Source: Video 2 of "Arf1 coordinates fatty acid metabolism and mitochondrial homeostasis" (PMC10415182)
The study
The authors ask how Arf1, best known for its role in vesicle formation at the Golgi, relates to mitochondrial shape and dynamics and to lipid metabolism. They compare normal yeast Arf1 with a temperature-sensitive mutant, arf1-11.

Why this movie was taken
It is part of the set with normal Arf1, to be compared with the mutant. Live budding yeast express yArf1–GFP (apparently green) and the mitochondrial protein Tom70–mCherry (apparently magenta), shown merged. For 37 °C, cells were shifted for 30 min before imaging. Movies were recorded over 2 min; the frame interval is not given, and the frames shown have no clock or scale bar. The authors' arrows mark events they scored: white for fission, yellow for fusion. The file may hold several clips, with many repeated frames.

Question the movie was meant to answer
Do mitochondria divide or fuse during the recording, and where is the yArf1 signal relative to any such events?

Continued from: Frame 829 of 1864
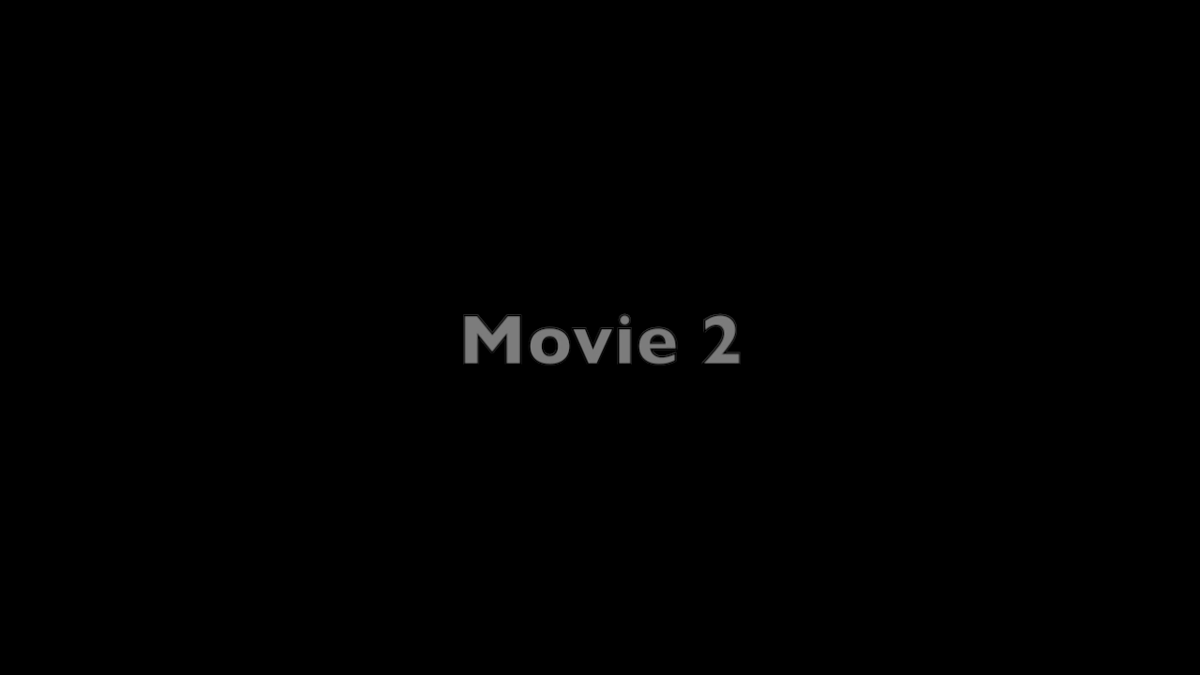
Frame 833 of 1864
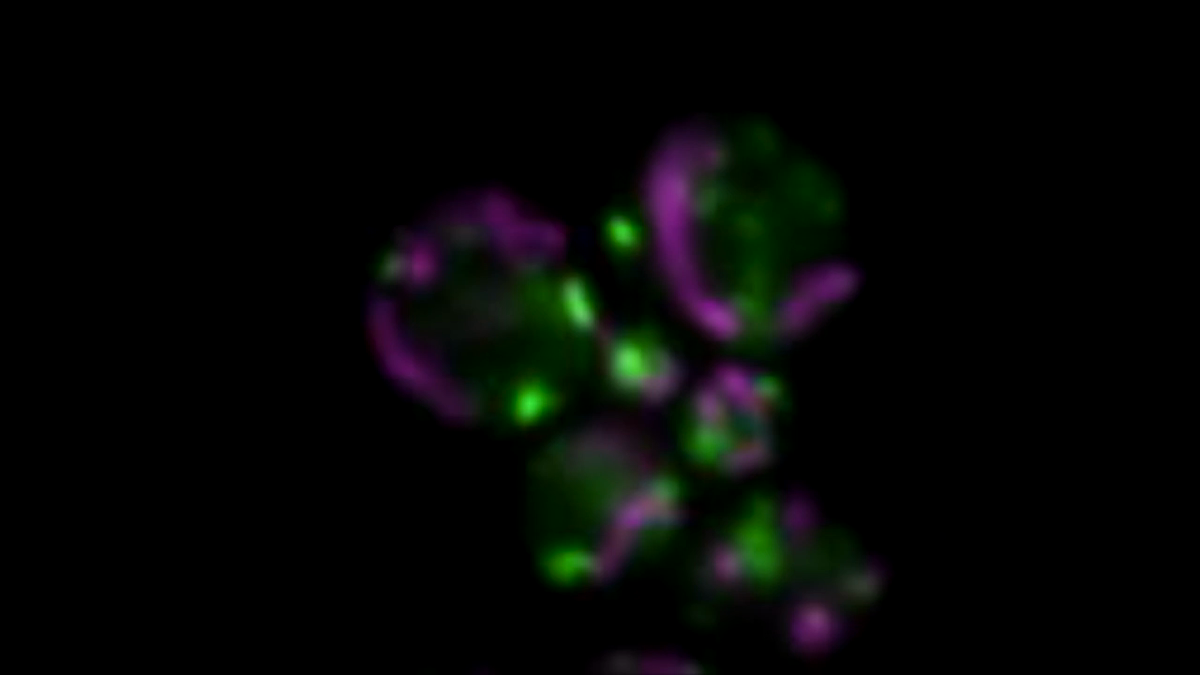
A new group of cells supplies the reference image for the second clip, with mitochondria beneath the cortex again but no arrow yet and no fission or fusion to score. In the large upper right cell, one long Tom70 tubule follows the cell edge and ends short of a second segment; faint yArf1 lies in and beside that gap, so the two pieces could be separate or joined out of focus.

yArf1 contact is uneven. The left cell keeps several bright puncta away from its main tubules, probably Golgi, whereas the lower cell's short tubule has yArf1 at both ends. The long cortical tubule has little along most of its length.

A thin Tom70 strand runs from near the left cell's elongated yArf1 body to a small neighbouring compartment. If that is its bud, the strand may be a mitochondrion being inherited through the neck, which in other work depends on Myo2-driven transport along actin. This thin strand, with yArf1 at both ends, is worth following for a break.

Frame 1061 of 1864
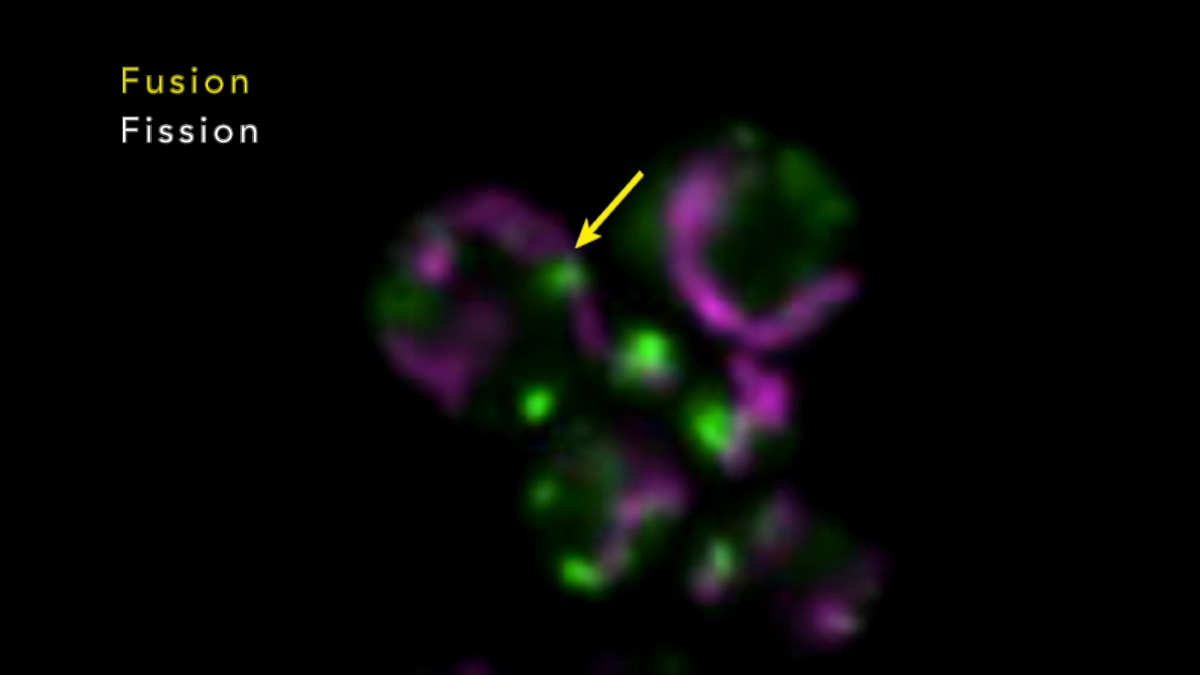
The left cell's two mitochondrial ends meet and become continuous at yArf1, so the scored fusion, at least of the outer membranes, probably happens within this interval. The upper tubule and the thin strand from the presumed bud start apart. A yArf1 body sits at the strand's leading tip, and as the strand lengthens into view and swings up, the body travels with it to the upper tubule's end. About halfway through the clip the Tom70 gap closes, and the bridge keeps to about half the upper tubule's signal, as expected for the thinner strand. yArf1 precedes contact here, as at the first fusion, and its movement with the tip is harder to put down to chance than a static neighbour would be. It could mark a tether or fusion site, or be a Golgi element attached to the moving mitochondrion.

The large upper right cell also closes its gap: Tom70 soon bridges the two cortical pieces and stays continuous. Faint yArf1 was there beforehand, but this is unmarked and could be a tubule entering focus. The small compartment below rearranges its Tom70 from a ring into a compact mass extending toward that tubule; if it is a bud, this may be inheritance through the neck.

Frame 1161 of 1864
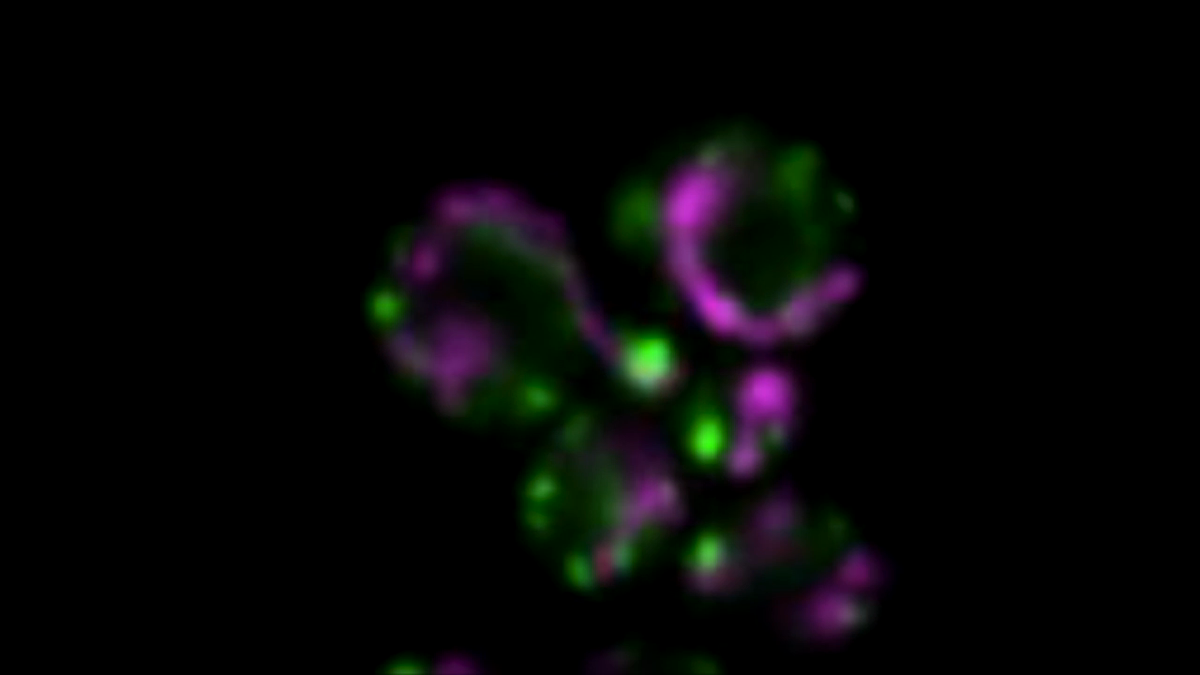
The left cell's two mitochondrial ends remain one continuous tubule, so the scored fusion probably succeeded and lasted. Tom70 can be followed from the upper tubule through the former gap into the thin strand, ending at the bright yArf1 body in the presumed bud. The yArf1 punctum at the junction, present through the joining, now shrinks and fades over several images to less than half its peak, leaving faint signal along the tubule's inner side. At both marked fusions, then, yArf1 is there before contact and dims afterwards. This would fit a transient role, perhaps with Arf1 released on GTP hydrolysis, but a Golgi element moving off or out of focus would look similar.

The bud-end yArf1 stays bright, so the loss at the junction is local rather than general bleaching. Another punctum passes along the upper tubule's far shoulder without a clear break or join.

The small compartment's Tom70 briefly reaches toward the large cell's tubule, then compacts away from it, which weakens my inheritance suggestion there.

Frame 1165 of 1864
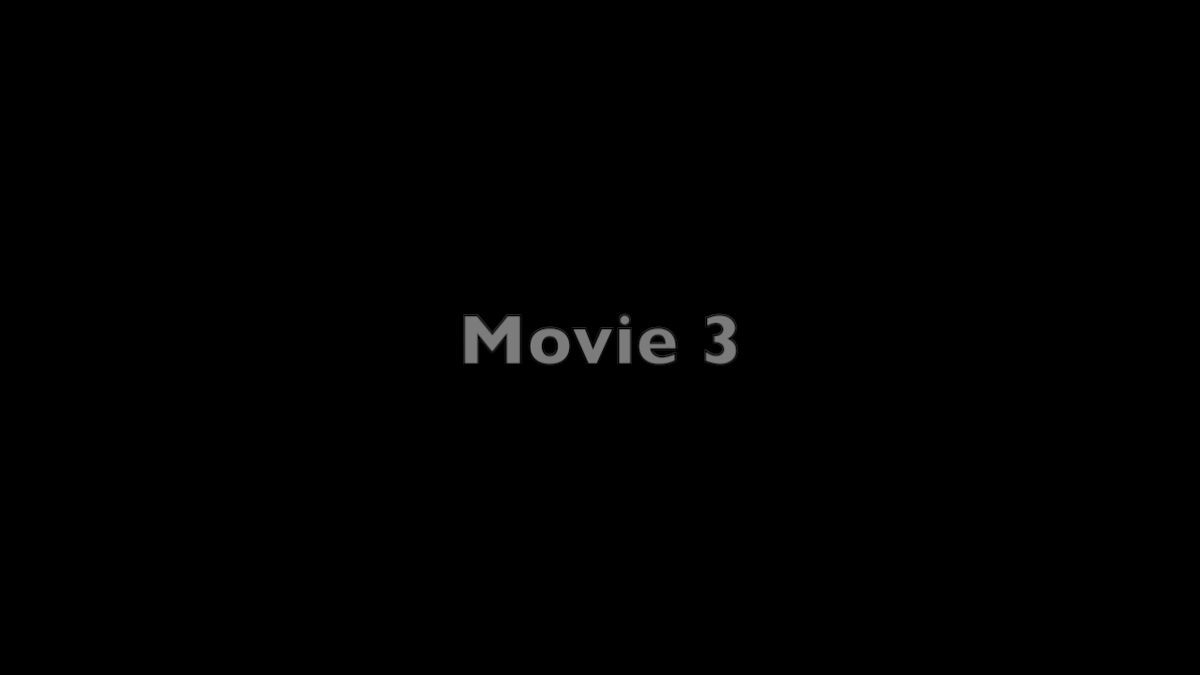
The yeast cells leave view as the "Movie 3" card replaces them, so this interval shows no new change in the mitochondria or yArf1. The left cell's joined tubule was still continuous when its clip ended, so the second fusion held for as long as it was recorded.

Three scored events now stand, two fusions and one fission, each with yArf1 at the site before Tom70 continuity changed. The same protein preceding opposite outcomes argues against Arf1 alone deciding whether a mitochondrion is cut or joined. More probably, if it contributes at all, it changes the local membrane, for instance its lipids or its contact with another organelle, while the Dnm1 or Fzo1 machinery sets the outcome; neither is labelled, so this is a guess.

With only one fission scored, another would be the most useful event in the next clip, especially if yArf1 again arrives before the tubule parts.

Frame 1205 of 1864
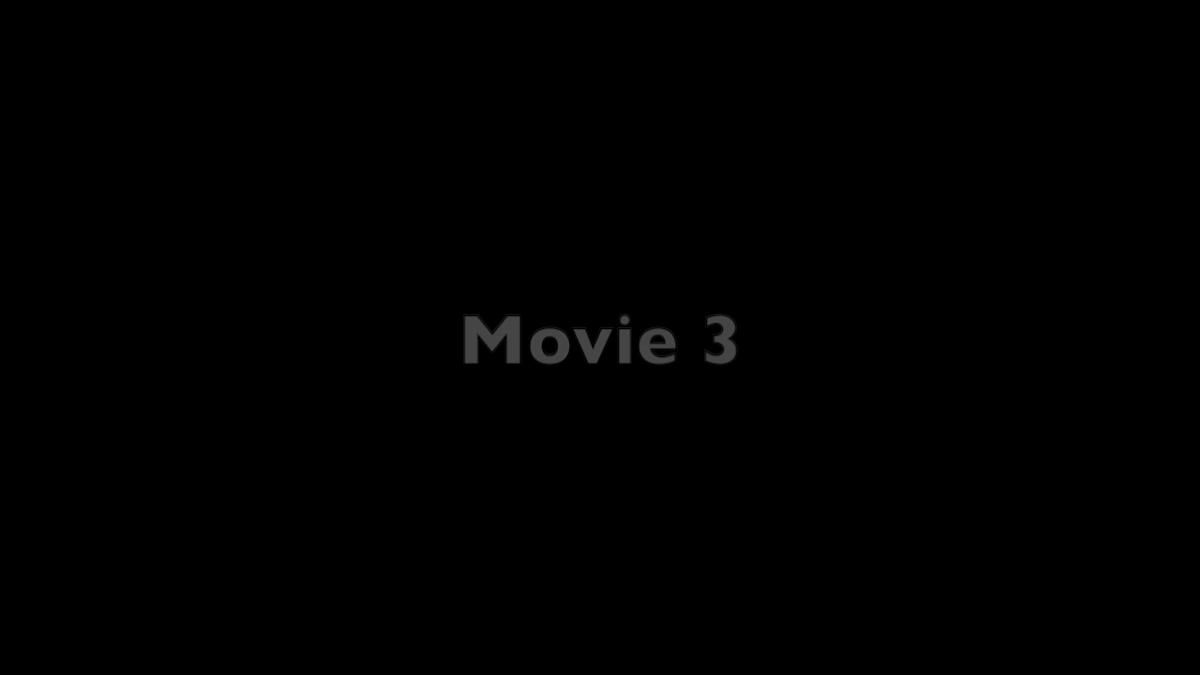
The yeast cells stay out of view while the "Movie 3" card fades in and out, so no mitochondrial division, fusion or yArf1 movement can be scored, and the evidence remains two marked fusions and one marked fission.

When cells return, how yArf1 reaches and leaves a site will say more than whether it is there. At the two fusions it lay at the facing ends beforehand and dimmed after joining, whereas at the fission a discrete punctum travelled in along an intact tubule, the pinch appeared after it arrived, and it was still there beyond the apparent break. If a second fission shows the same arrival before pinching, that would fit a role in constricting or cutting the tubule. If yArf1 is instead there from the outset, or missing, the first sequence may have been one Golgi element passing by chance. The clips were probably chosen to show events, so they cannot give rates.

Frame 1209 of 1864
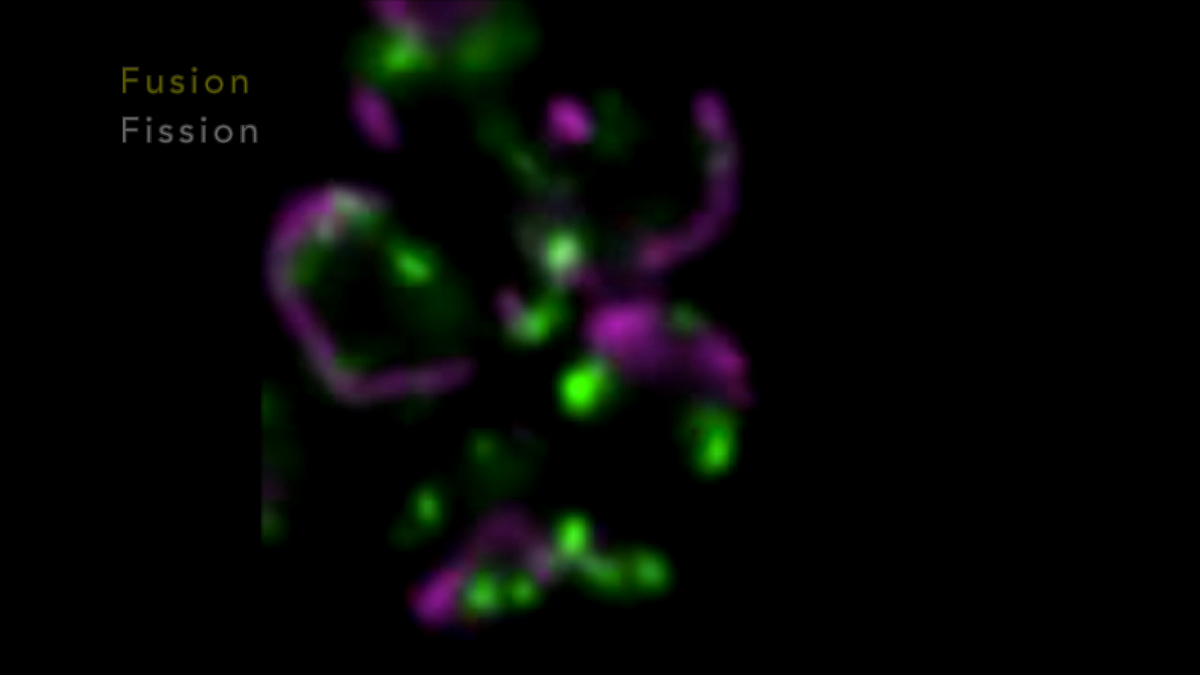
A third group of cells comes into view, with mitochondria that differ from cell to cell; no event is marked yet, so this is only the reference image. The left cell holds one long, unbroken Tom70 tubule around much of its edge, with yArf1 overlapping its upper end and fainter yArf1 along the inner side and near the lower bend. If yArf1 contact alone caused division, this tubule would be a likely place to break.

The central cell or cells carry a thick, blurred Tom70 mass, probably several tubules overlapping or out of focus, with a very bright yArf1 body at its edge. A tubule curving above it has faint yArf1 partway along and ends close to the mass, so a connection there is unclear. In the lower cell, several yArf1 puncta crowd a bent tubule, and chance contact is likely. Short Tom70 pieces elsewhere may be separate mitochondria or parts of tubules crossing the focal plane.

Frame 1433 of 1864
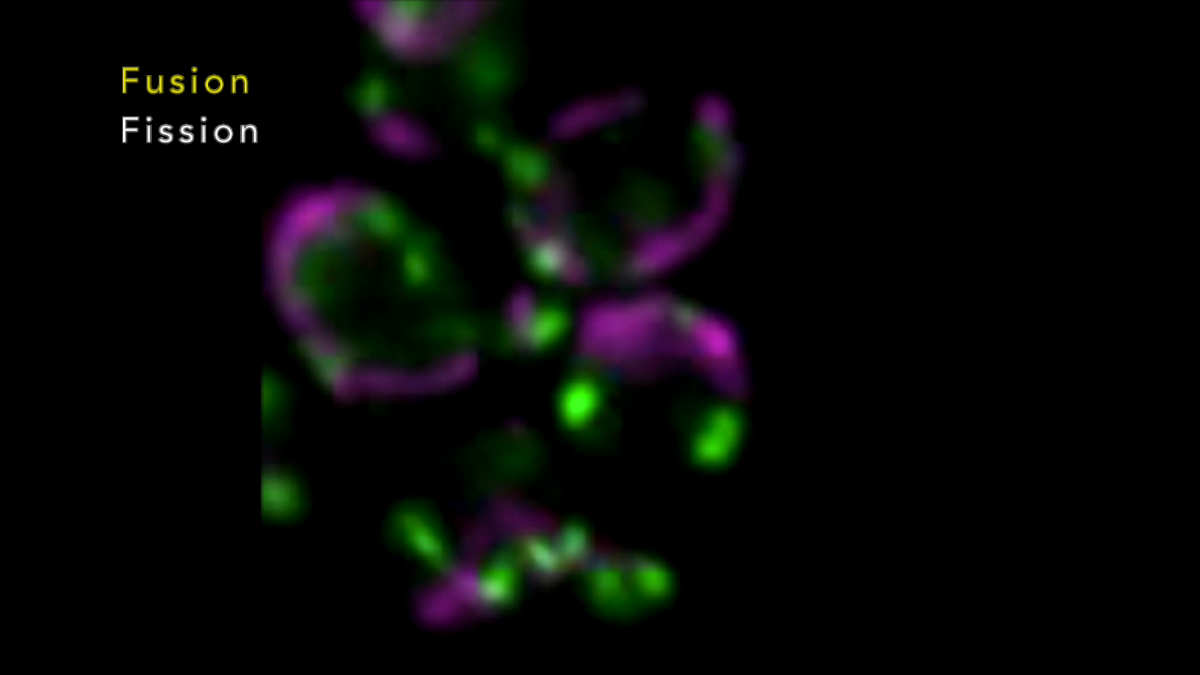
The central cell's upper tubule probably divides near its tip, but the separation does not last. Tom70 is continuous at first; the tip then draws away as a small piece beyond a gap at the fission arrow, where Tom70 falls almost to background. yArf1 overlaps the tubule just below the tip from the outset. As the gap opens, this signal shifts to the tubule's facing end and its peak rises by about half. It thus precedes the apparent break as at the first fission, but as a faint local pool that strengthens rather than a punctum travelling in.

After the arrow disappears, the tip moves back and Tom70 across the site returns to its starting level, with yArf1 still alongside, spread along the tubule and then strengthening again. This could be rapid re-fusion or a touch between separate ends; a thinned bridge that was never cut is less likely, though not excluded, given how far Tom70 fell. It is not a replay, because a compact mitochondrion in the same cell has meanwhile lengthened, or turned into focus, along the upper edge and stays that way.

That cell's edge now looks distinct from the Tom70 mass below, which probably belongs to a neighbour, so the connection I left open is unlikely. The left cell's long tubule stays unbroken despite repeated yArf1 contact.

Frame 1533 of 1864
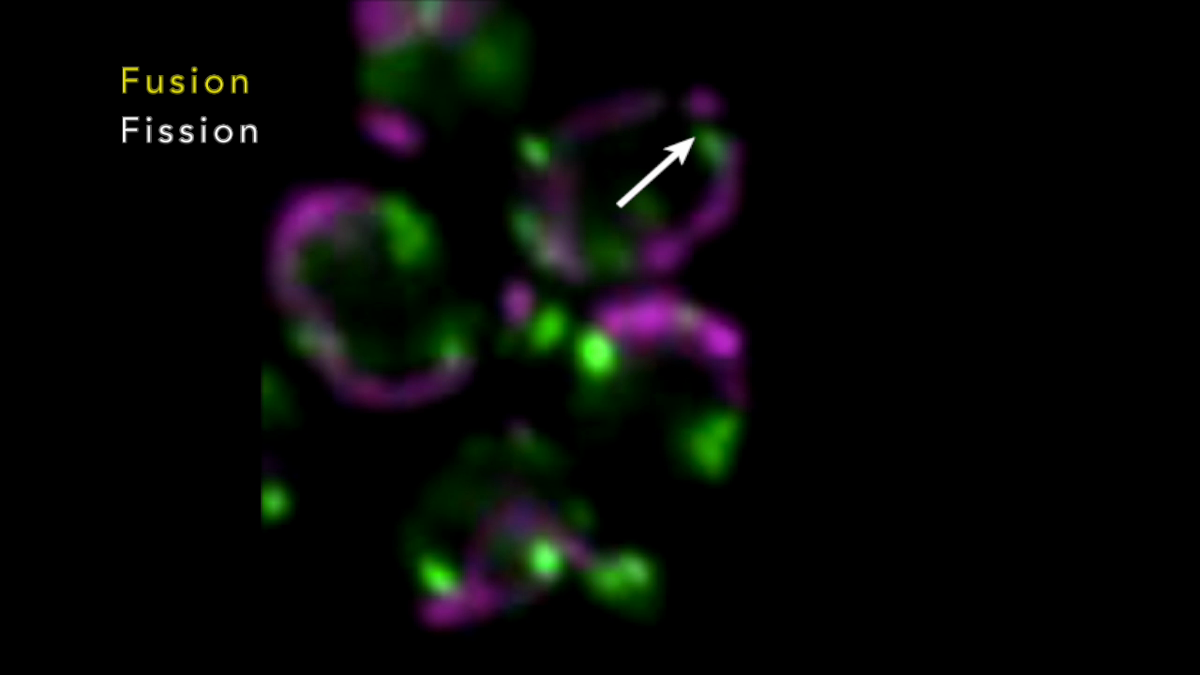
The upper cell's mitochondrion separates again at the same site, and the authors' fission arrow returns, so they score a second division. The Tom70 bridge between tip and tubule thins, flickers, then falls to a dim gap that persists through the last images while the tip shifts toward the mitochondrion along the upper edge. This makes a real rejoining in between more likely, followed by a new cut, although a brief touch and release would look similar.

yArf1 at the site roughly doubles in peak brightness while Tom70 still bridges it, before the lasting gap, and stays at the tubule's new end rather than leaving with the tip. The whole group of cells brightens far less, so the gain is local. As at the first fission, strong yArf1 precedes the break and outlasts it, which fits recruitment to the site but could also be a Golgi element moving in and resting there.

The neighbour below brings its bright yArf1 body up to the end of its Tom70 mass, which meanwhile sharpens into a thick tubule, perhaps by moving into focus. A small Tom70 piece nearby instead parts from its yArf1 punctum. The left cell's tubule stays unbroken even as yArf1 gathers at both ends, so contact alone still does not predict division.

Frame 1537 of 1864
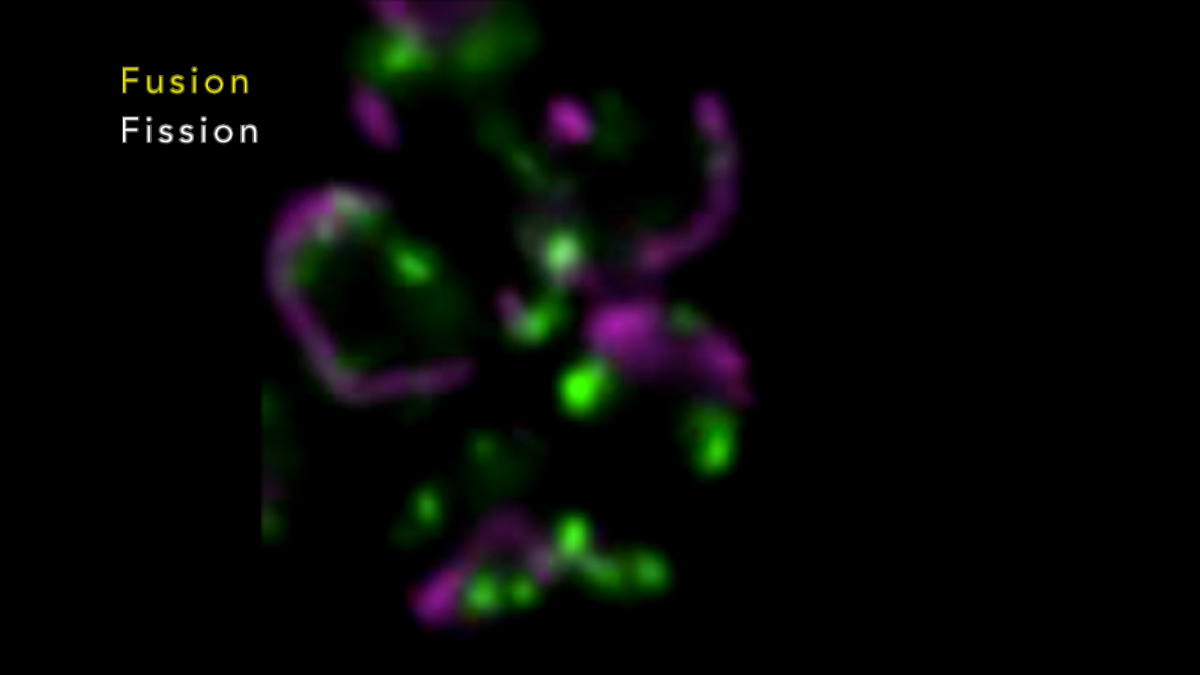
The upper cell's mitochondrion has probably not re-fused; the recording appears to have restarted. The Tom70-marked tip is abruptly continuous with its tubule again, the mitochondrion along the upper edge is compact as at the clip's start, and the left cell and lower neighbours return to their earlier arrangements together, too much for one step of real remodelling.

The restart gives a direct before-and-after comparison. Before division, faint yArf1 overlaps the intact tubule just below the tip, whereas late in the clip a yArf1 signal more than twice as strong caps the tubule's new end. Arf1 was therefore near the future break from the outset, and in the showing just ended most of the gain came before the lasting gap. That could mean local recruitment or a Golgi element moving in or into focus. The replay repeats the same events and adds no independent ones.

